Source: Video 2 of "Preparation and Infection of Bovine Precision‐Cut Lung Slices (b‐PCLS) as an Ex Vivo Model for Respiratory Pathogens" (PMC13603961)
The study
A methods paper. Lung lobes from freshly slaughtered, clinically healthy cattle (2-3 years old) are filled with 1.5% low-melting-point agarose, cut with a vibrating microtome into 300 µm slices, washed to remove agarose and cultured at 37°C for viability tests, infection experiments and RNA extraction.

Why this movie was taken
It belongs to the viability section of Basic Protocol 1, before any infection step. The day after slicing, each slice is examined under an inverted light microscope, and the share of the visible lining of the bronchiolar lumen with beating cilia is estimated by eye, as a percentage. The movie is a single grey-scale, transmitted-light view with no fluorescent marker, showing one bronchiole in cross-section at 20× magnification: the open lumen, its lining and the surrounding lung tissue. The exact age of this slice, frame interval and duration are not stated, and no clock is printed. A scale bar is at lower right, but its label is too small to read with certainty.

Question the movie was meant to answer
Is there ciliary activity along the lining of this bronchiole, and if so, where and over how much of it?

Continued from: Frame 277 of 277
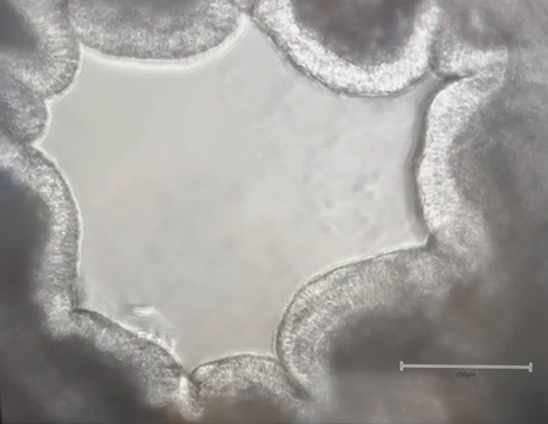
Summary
A bronchiole is lined by tall epithelial cells. In living airways generally, the ciliated cells among them use ATP-powered dynein to beat and move mucus. Here cilia beat throughout the movie (frames 1-277) on the crown of the lower-right fold, where a thin apical fringe flickers at about one cycle every 4-5 frames while the cells beneath stay still. The epithelium stays attached and the folds keep their shape, with no visible shedding of the lining or change in smooth-muscle tone; shifts of the whole view are not tissue movement.

Fluid moves slowly in several places. A particle creeps along the upper-right fold toward the cleft beside the right-hand fold (mainly frames 24-87), fading as it goes. A second body leaves the cleft between the right-hand and lower-right folds (about frames 98-122), turns back (122-139), then rises and is carried toward the right-hand fold as it defocuses (139-180). A speck in the open lumen drifts steadily about 40 µm away from the right-hand fold (frames 80-277). Cilia could drive these movements, but convection or settling could contribute. The luminal patches and the lower-left flake stay anchored.

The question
Yes, there is ciliary activity, but it can be shown over only a small part of the lining. Rhythmic beating is clear along about 90 µm of the lower-right fold's crown, roughly 6% of the visible outline, in every interval examined. Weaker, irregular flicker extends along the same fold toward its cleft with the right-hand fold; counting it would bring the share to perhaps 14%. A spot about 10 µm long at the lower end of the left wall may also beat, weakly. The right-hand fold's dark rim, the upper-right fold and the left-hand folds' bright edges show no beat.

These figures are a minimum. The recording is shaky and compressed, and much of the apical edge is blurred, so cilia there could beat unseen. Other work scored bovine slices by dividing each bronchiole into ten segments by eye, and used only slices active in all of them (PMC6631151); this movie cannot establish that. The frame interval is unknown, so beats per second cannot be given, and a faster beat could be sampled as a slower one.

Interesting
1. Beating is rhythmic but not visibly coordinated: points a few micrometres apart already flicker out of step. In airways, metachronal waves arise when adjacent ciliated cells beat slightly out of phase (PMC11444503). Either coordination is poor here or the wave is too fine or fast for this recording. I am confident of the beating, but not of the lack of coordination. High-speed filming at higher magnification would decide.

2. Only one fold's crown beats detectably. It may be the only part whose apical edge lies in focus, or the others may carry fewer or inactive cilia. I cannot choose between these. A focus series around the lumen, then acetylated-tubulin staining of the same slice, would separate optical from biological patchiness.

3. The body near the cleft reverses and follows a curved path while the central speck drifts one way. A ciliated stretch beside a cleft could set up a small eddy. Confidence in the paths is good, in the cause low. Add fluorescent beads and compare with slices whose ciliary motility is blocked.

4. Patches near the right-hand fold stay fixed while specks elsewhere drift, as does the lower-left flake. Residual agarose or mucus may hold them and hinder transport. I am fairly confident that they are immobile, but not of their composition. Use labelled agarose and mucin staining, and compare washing times.

